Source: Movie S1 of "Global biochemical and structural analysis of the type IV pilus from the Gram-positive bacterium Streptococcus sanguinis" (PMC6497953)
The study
The authors examine the composition and structure of type IV pili, thin surface filaments, in this Gram-positive bacterium. Its pili contain two major subunits, PilE1 and PilE2. Earlier work showed that mutants lacking one of them still make filaments from the other.

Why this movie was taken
It belongs to a microscopic motility assay on the single deletion mutants. The strain is probably ΔpilE1 (only PilE2 left); the file itself does not say, and the companion movie shows the other mutant, ΔpilE2. Bacteria were grown for 2 h in liquid medium in a glass-bottom chamber at 37 °C with 5% CO2, then filmed under the same conditions. One greyscale panel, with no fluorescent marker described, shows a small chain of cells attached to a coverslip. The printed clock runs from 00:00 to 00:30 (30 s; 306 frames, about 0.1 s apart). Scale bar 5 µm.

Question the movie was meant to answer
What, if anything, does a chain of cells with pili made from a single major pilin do on the surface over 30 s, and if it moves, how fast and in what direction relative to its long axis?

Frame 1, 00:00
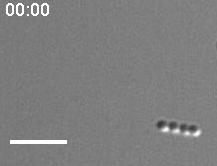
Streptococcus sanguinis, a round Gram-positive bacterium, divides along one axis and its daughters stay joined by their walls, so the moving unit here is a short chain: four cells, about 4 µm end to end. Contrast comes from the cells' refractive index, so the pili themselves, only nanometres thick, cannot be seen and must be inferred from what they do to the chain.

In type IV pilus systems generally, a membrane-embedded machine assembles pilin subunits into a filament that extends, sticks to a surface, and is then pulled back as an ATP-driven motor, PilT in this species [PMC8179133], returns subunits to the membrane. Retraction against a fixed attachment drags the cell toward it. Wild-type pili of this species contain both PilE1 and PilE2, and mutants lacking either one are still piliated [PMC10628169]. This strain should therefore build its filaments from a single major pilin: PilE2 if it is ΔpilE1, PilE1 if it is ΔpilE2. The frame cannot say which. The test is whether such single-pilin filaments still hold, retract and generate force. Directed movement would suggest they do, whereas random jiggling or drift along with the liquid would not.

At time zero the chain lies nearly straight, with all four cells in similar focus, consistent with it lying flat on the coverslip. One frame cannot show whether it is moving, or which end would lead.

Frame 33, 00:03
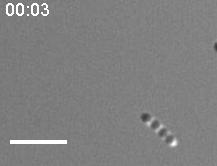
The chain is already travelling across the coverslip, shifting its middle about 1.7 µm in 3 s, or roughly 0.5 to 0.6 µm/s. The same end cell stays in front and advances in every sampled step, which fits pulling by retracting pili, here of a single major pilin, better than random jiggling. Liquid drift is not yet excluded, although a neighbouring cell just entering view shifts far less.

The chain sets off nearly along its long axis, then rotates about 35°, with a brief lull near 2 s. The front cell swings to one side and the rear cell to the other, so the body now lies oblique to its path. A single pull on the front tip should instead keep the chain aligned. Several pili pulling off-axis from different cells could explain the turn, as could thermal rotation of a loosely held chain. Its unchanged length suggests it turned in the surface plane, without lifting an end.

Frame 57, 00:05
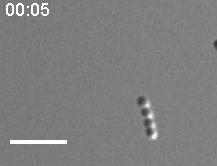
The chain keeps crawling with the same end cell in front, its middle advancing about 1.5 µm in a little over 2 s. At about 0.6 µm/s, it has barely changed speed. That persistence supports repeated retraction of the single-pilin filaments, in which new pili take hold as others finish pulling.

The body also turns by another 30° or so, in uneven steps. The front cell runs almost straight along a new heading, and the chain ends nearly lined up behind it, as a pull near the front would favour. But the rear cell covers more ground than the front (about 1.9 versus 1.5 µm), largely sideways to the body. Passive towing does not readily explain that, so rear or middle cells are probably pulling too. Thermal rotation may contribute.

The partly visible neighbour shifts only about 0.2 µm, arguing against bulk flow unless it is more firmly attached. The chain's steady cell-to-cell spacing still indicates turning in the surface plane.

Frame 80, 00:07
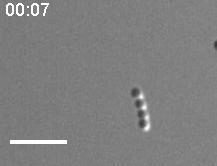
The chain keeps the same end in front but slows, its middle advancing about 0.9 µm in a little over 2 s (roughly 0.4 µm/s, down from 0.6). The rear cell first swings sideways by about 0.6 µm in under half a second while the front barely moves, turning the body about 10° around its leading end. This fits a held front with a brief pull on the rear, or a loosely attached rear moving thermally.

The turn then reverses over the next second or so. The front cell veers sideways as it advances while the rear follows more nearly along the body, as expected when retraction near the front resumes the main pull. Progress is slowest during this realignment, about 0.3 µm/s, then recovers to about 0.5 µm/s. That unevenness probably reflects changes in which pili are attached and pulling, though the pili remain unseen. The neighbour scarcely shifts, again giving no sign of bulk flow.

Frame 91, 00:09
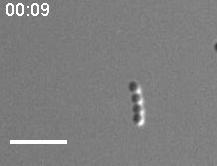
The chain repeats a two-step pattern: its tail swings, then the whole chain is drawn forward. For about the first 0.4 s the rear cell slides sideways by roughly 0.4 µm while the front cell advances only about 0.1 µm, turning the body by about 7°. All four cells then advance together, nearly along the long axis and with the same end leading, covering about 0.4 µm in 0.6 to 0.7 s (roughly 0.6 µm/s).

The rotation probably begins with a sideways pull from pili near the rear while the front is held, though thermal swinging of a loose tail fits too. The straight advance is better explained by retraction directed forward, by the single-pilin filaments. The chain keeps its slight bend as it turns, so the joined walls make it swing as one fairly stiff unit.

The neighbour's visible edge shifts about 0.2 µm almost opposite to the chain's advance, which further weakens shared liquid flow as the cause.

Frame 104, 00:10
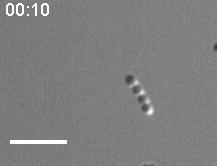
The chain keeps crawling with the same end in front, but where it is held and pulled seems to shift along its length. For about 0.4 s the front cell slips sideways by roughly 0.25 µm while the rear cell barely moves, so the chain pivots near its rear. Then, within about 0.3 s, the rear cell jumps roughly 0.6 µm, mostly sideways, while the whole chain advances about 0.25 µm. Swing and advance now overlap, so the two-step order I described earlier is not a fixed cycle.

Overall the middle moves about 0.8 to 0.9 µm in 1.3 s (0.6 to 0.7 µm/s), and the body turns about 22°, leaving it oblique to its path. Thermal swinging could supply much of the turn, but not readily the sustained advance. Single-pilin pili attaching and retracting from different cells would explain both.

Another cell edges into view on the rear side of the chain; whether it crawls is not yet clear. The first neighbour still hardly moves.

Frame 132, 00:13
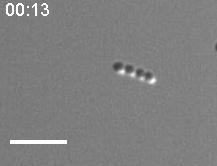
The chain crawls partly sideways in a long one-way turn, which a pull on its front tip alone would not produce. Its middle advances about 1.9 µm in 2.8 s. At about 0.7 µm/s the average pace hardly differs from before, but it is uneven: roughly 0.5 µm/s at first, then peaking near 1 µm/s as the turn gets going. The rear cell travels about 2.7 µm and the front only about 1.5 µm, turning the body by about 45°.

The front cell's path bends to stay near the body axis, while the rear keeps nearly its original heading and so sweeps crosswise. The chain therefore probably needs a sideways force behind the front, from retracting single-pilin filaments on rear or middle cells, with others pulling forward at the front. Thermal rotation could reach this size, but after a brief pause near the start the turn keeps the same direction, unlike the earlier reversing swings, which favours a sustained pull. Constant length again indicates turning in the surface plane.

The first neighbour slips out of view and returns to almost the same spot, more like jiggling in place than crawling; the second leaves view, its behaviour unresolved.

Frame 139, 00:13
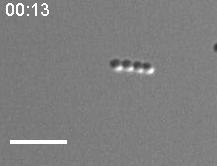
The chain is now pulled mostly broadside, with the rear cells doing more of the travelling. In about 0.7 s its middle moves 0.6 µm (near 0.9 µm/s), the rear cell about 0.9 µm and the front only about 0.4 µm, which turns the body another 12° or so and seems to continue the last turn. Type IV pilus motors in other bacteria can retract this fast [PMC3691265].

The load appears to shift within the interval. Both ends first creep forward. For about 0.2 s the front then almost stops while the rear swings around it, as if the front were held and a pilus behind it retracted sideways. Then the front is released or pulled too, and the whole chain moves obliquely, fastest of all. Thermal motion could match so brief a swing; its repetition in one direction better supports retraction of the single-pilin filaments.

The neighbour only jiggles, so shared flow remains unlikely.

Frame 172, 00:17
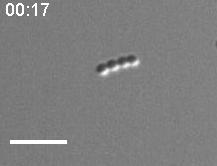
The chain's advance stalls and then picks up again along its long axis, as expected if retraction pauses and new pili then take hold. For roughly the first second its middle shifts only about 0.1 µm. It is not rigidly held, though. The front cell stays within about 0.1 µm while the tail rocks to one side and back across, covering nearly half a micrometre between extremes and turning the body by about 9°. That fits a chain held near its front with a loose tail moving thermally, or brief opposing pulls at the rear. The front's pili may be between retractions, or pulling against one another.

The chain then accelerates from about 0.3–0.4 to 0.8 µm/s, covering another 1.2 µm or so, which fits a growing share of single-pilin filaments pulling forward, or the release of a tether holding it back.

The chain turns by over 20° as it speeds up. The leading and trailing cells swing about 0.5 µm to opposite sides while the middle stays on course, so one off-axis pull at the front does not suffice. Pili pulling sideways near both ends could do this; thermal rotation remains possible. The neighbour shifts only slightly, and away from the chain's heading, again contrary to shared flow.

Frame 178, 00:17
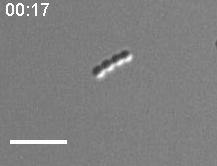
The chain holds the pace it had just regained, but its tail is now swept sideways while the front pulls straight on, so more than one site is probably under load. In about 0.6 s the middle advances roughly 0.5 µm (near 0.8 µm/s) with the same end leading. The front cell travels about 0.4 µm, nearly along the body. The rear goes about 0.7 µm, mostly crosswise, so the chain turns another 13° or so and moves obliquely to its long axis.

The advance is fairly steady, but about half the turn comes in the last 0.2 s, as if a sideways pull behind the front took hold, or a rear tether let go, while forward retraction of the single-pilin filaments continued. Thermal rotation could produce a turn this size, though it never visibly reverses here, and would not readily explain the sustained advance. The neighbour's visible edge stays put, again giving no sign of flow.

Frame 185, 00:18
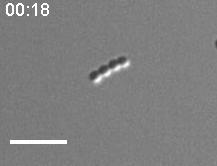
The chain stops swinging and now glides obliquely as one rigid unit, which suggests that pulls along its length have come into rough rotational balance. In about 0.7 s its middle advances roughly 0.55 µm, still near 0.8 µm/s. The same end leads, but the path runs about 30° off the long axis. The front and rear cells travel similar distances, and the body holds its angle to within a degree or two until the very end, when the rear slips sideways by about 0.15 µm.

An off-axis pull on the front cell alone should turn the chain. Retraction from middle cells, or from both ends at once, would carry it sideways and forward without turning. By a rough estimate, a free chain this size would also rotate thermally by around 10° in this time, so its steadiness suggests several attachments under tension. The single-pilin filaments stay unseen. The neighbour barely shifts, again giving no sign of flow.

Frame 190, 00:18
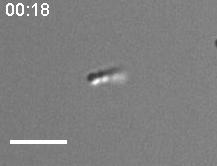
The chain's rear has probably lost its hold on the coverslip and lifted into the liquid, while the front cell stays held by its pili. After about 0.1 s of near stillness, the rear cells abruptly swing sideways and begin to blur. They sharpen slightly, then blur much more, while the front cells stay fairly crisp, so the chain has tilted rather than the whole view losing focus. The glass leaves the tail only one way to tilt, up.

The rear sweeps about 1 µm in 0.5 s and the body turns by 15–20°, while the front advances only about 0.25 µm. Release of the last rear tether, followed by thermal swinging, would explain both the suddenness and the wavering tilt; a retraction-driven flip is less certain. The front's continued progress suggests its single-pilin filaments still anchor it and may still pull.

The multi-point balance I inferred just before was therefore short-lived, and some earlier tail swings may also have been those of a loose tail.

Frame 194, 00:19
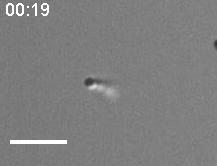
The chain now pivots on its front cell with most of its body lifted off the glass. In about 0.4 s the rear sweeps roughly 1.5 µm and the body turns about 30°. The middle cells blur too and the chain looks shorter, as expected if it is tipping up more steeply and leaving mainly the front cell near the coverslip.

At nearly 4 µm/s, the tail outruns the 1–2 µm/s of pilus retraction in gonococci [PMC3691265], so direct hauling by a rear pilus is unlikely. A short off-axis pull on the front cell, levered along the stiff chain, could swing the tail this fast. Thermal motion surely contributes, but this turn is large for so brief a time and does not reverse within it.

The front cell moves about 0.45 µm, mostly sideways to the body, and slows as it goes. It therefore seems tethered rather than rigidly fixed, probably by the single-pilin filaments. The neighbour barely shifts, giving little sign of flow.

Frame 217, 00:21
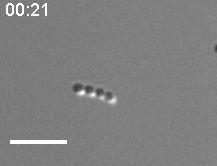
The chain lowers its raised tail back to the coverslip and then resumes crawling, so losing the rear hold was reversible. The raised tail first swings a little further and then partly back, as a loose tail would. The cells sharpen in sequence from the front backward and the chain regains its length, as a stiff rod does when it tips down around an anchored end. Gravity alone should settle so small a chain more slowly, so pili behind the front may have helped reel it in, though thermal tilting could also have returned the tail within reach.

While the tail comes down, the front cell shifts only about 0.2–0.3 µm in 0.8 s or so. Over the last 1.2 s, with the last cell still sharpening, the front advances about 0.9 µm and the middle near 0.6 µm/s, back to the earlier pace. Renewed travel as more cells regain the surface suggests that they share the pulling by single-pilin filaments.

The front veers sideways while the rear follows nearly along the body, turning the chain back by about 8°, which fits an off-axis pull near the front. The neighbour shifts about 0.4 µm, mostly across the chain's heading, so shared flow remains unlikely.

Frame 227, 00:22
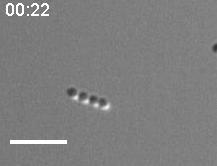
The chain keeps crawling with all four cells down on the glass, and its motion changes from mostly forward to mostly sideways, probably because the main load passes from pili near the front to pili farther back. In about 1 s its middle covers about 0.75 µm (near 0.8 µm/s). For the first half it moves roughly along its long axis, with front and rear keeping pace. It then veers broadside: the rear cell travels about 0.6 µm and the front only about 0.35 µm, turning the body by some 5°.

So small a turn could be thermal, but the whole chain's sideways displacement is harder to explain that way. Every cell stays fairly sharp, so unlike the swing at 00:18–00:19 this is not a lifted tail pivoting freely. The recovered rear has probably reattached and is retracting its single-pilin filaments again. The neighbour shifts about 0.2 µm, but not in the chain's new sideways direction, so shared flow does not explain the veer.

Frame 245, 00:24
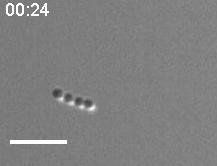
The chain keeps crawling with the same end in front, but its sideways pulls now largely cancel as turns. Its middle covers about 1.25 µm in 1.8 s (0.7 µm/s), and the body ends at its starting angle.

In the first 0.9 s the chain advances at about 0.8 µm/s. Its rear swings out by 3–4° and back by about 8°, which suits either thermal rocking or pili taking turns at the two ends.

It then slows to roughly 0.5 µm/s and runs almost along its long axis, as if mainly pulled from the front. In the final 0.3 s all four cells jump obliquely at about 1 µm/s without turning, so retraction of single-pilin filaments behind the front has probably joined in, or a tether has let go.

The cells stay sharp, arguing against another lift-off. The neighbour leaves view in the opposite direction, again contrary to shared flow.

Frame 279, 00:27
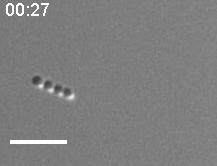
The chain keeps crawling, same end in front, but its sideways pull switches from one flank to the other, probably as pili on opposite sides take over the load. Its middle ends up about 2.1 µm away after some 3.4 s (0.65 µm/s), within roughly 10–15° of its long axis.

At first all four cells shift obliquely together without turning. The rear then slides about 0.7 µm outward while the front advances less, about 0.5 µm, turning the body by about 15°. Next the chain holds this angle for over a second and covers about 1.1 µm, now veering toward the opposite flank. Finally the rear sweeps back about 0.65 µm, undoing most of the turn.

Thermal rocking could explain the two tail swings, but the steady angle between them better fits several single-pilin filaments under tension. The cells stay sharp, giving no sign of lift-off. The neighbour is essentially out of view, yet the reversal of sideways motion argues against steady flow.

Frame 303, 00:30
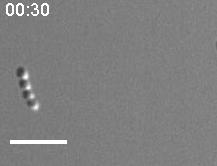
The chain ends the movie still crawling with the same end in front, but its tail swings through the largest turn since the lift-off and seems briefly to leave the glass again. For about 1.2 s its middle advances roughly 1 µm (0.8 µm/s) at a steady angle, speeding up toward the end. Then the body turns about 50° in the next 1.2 s. The rear cell sweeps some 2.4 µm, fastest early on (about 3.5 µm/s for 0.3 s), while the front advances only about 0.8 µm, curving along with the body axis.

During that fastest sweep the two rear cells blur for a few tenths of a second while the front cell stays crisp, then sharpen again as the turn slows. The chain shortens by only about 5%, so this is a shallower, shorter lift than at 00:18–00:19. A rear tether giving way while pili nearer the front keep pulling off-axis would explain the abrupt start; thermal rotation alone rarely turns so stiff a chain this far. The sweep is again faster than pilus retraction in gonococci [PMC3691265], so direct hauling by a rear pilus is unlikely.

The neighbour, back at the edge, hardly shifts. Across 30 s, persistent travel, usually at 0.6–0.8 µm/s and often oblique to the long axis, supports working retraction by single-pilin filaments.

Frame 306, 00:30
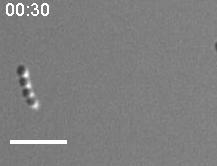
The chain makes one more short advance as the movie closes, and its large tail swing has stopped. In about 0.3 s all four cells shift roughly 0.1–0.15 µm together (about 0.4–0.5 µm/s), with the same end in front and a heading some 20° off the long axis. The body angle changes by no more than 1–2°, too little to call a turn. The rear has therefore probably regained a hold, or its sideways load has eased, while other pili keep pulling; so brief a pause could also be chance in a loose tail's thermal motion.

This step alone is too short to prove retraction, but it continues the persistent travel seen throughout. The movie thus supports working, force-generating filaments made with a single major pilin. It cannot show the pili themselves, which pilin they contain, or how this strain compares with wild type or a mutant lacking the retraction motor.

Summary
*S. sanguinis* cells stay joined after division, so four cells move as one stiff chain. In type IV pilus systems generally, filaments extend, adhere and are pulled back by a motor, dragging the cell. Here the pili, built on one major pilin, are too thin to see, so their action is inferred.

The chain was moving from the first second, slowed around 00:06–00:07, and travelled obliquely while turning at about 00:10–00:13. Its advance nearly stalled for a second around 00:14 while the tail rocked, then climbed back to about 0.8 µm/s by 00:17. At 00:18–00:19 its rear blurred and swung while the front stayed sharper, probably because the tail lifted off the glass. By 00:21 the tail was down and crawling had resumed. It continued to 00:30, with a 50° tail swing near 00:29 during which the rear cells blurred briefly again. The same end led throughout, except while the tail was lifted and the front pivoted. Repeated attachment and retraction by several cells best explains the sustained travel; thermal rotation probably contributed to the turns.

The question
The movie partly answers the question. The chain clearly moves: comparing 00:00 with 00:30, its middle shifts about 14 µm (net 0.46 µm/s), usually crawling at 0.6–0.8 µm/s between pauses. The direction is variable: sometimes along the long axis (start, about 00:23), often oblique or nearly broadside (about 00:13, 00:22). The body angle changes strongly between 00:00, 00:10, 00:17 and 00:22. The neighbour's small shifts argue against flow.

Which pilin drives it is unsettled. The four-cell chain in the companion movie of the other single mutant also travels, but more slowly: about 6.6 µm net, typically near 0.25 µm/s. Published work reports that ΔpilE1 moves slower and ΔpilE2 faster than wild type [PMC10628169], and that PilE1 pili drive faster movement than PilE2 pili [PMC11121087]. By speed, the chain here fits ΔpilE2 (PilE1-only) at least as well as the ΔpilE1 label, though one chain per strain cannot decide.

Functional single-pilin pili are well supported, but not proven by this movie: it shows one chain, unseen pili, an unconfirmed strain and no motor mutant or wild-type control.

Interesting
First, one end leads for 30 s despite large turns. The rear two cells also sit closest together in about four fifths of frames, and the front two farthest apart on average, so the chain may be polarised by cell age or division stage. The leading is clear; the link is a guess. Many chains could be scored for leading end, with a label for old and new walls.

Second, the tail apparently lifts at 00:18–00:19, is back down by 00:21, and lifts more shallowly near 00:29. The front's hold may let the chain survive losing rear attachments. I am fairly confident of the first tilt, less of the second or of pilus-driven recovery. Three-dimensional tracking, with a retraction-motor mutant that still makes pili, would test it.

Third, sideways travel without turning (about 00:18, parts of 00:24–00:27) suggests that several cells pull together, by coordination or simple tug-of-war. I am moderately sure of multiple pulls and unsure of coordination. Labelled pili, or comparing single cells with chains of different lengths, could distinguish these.

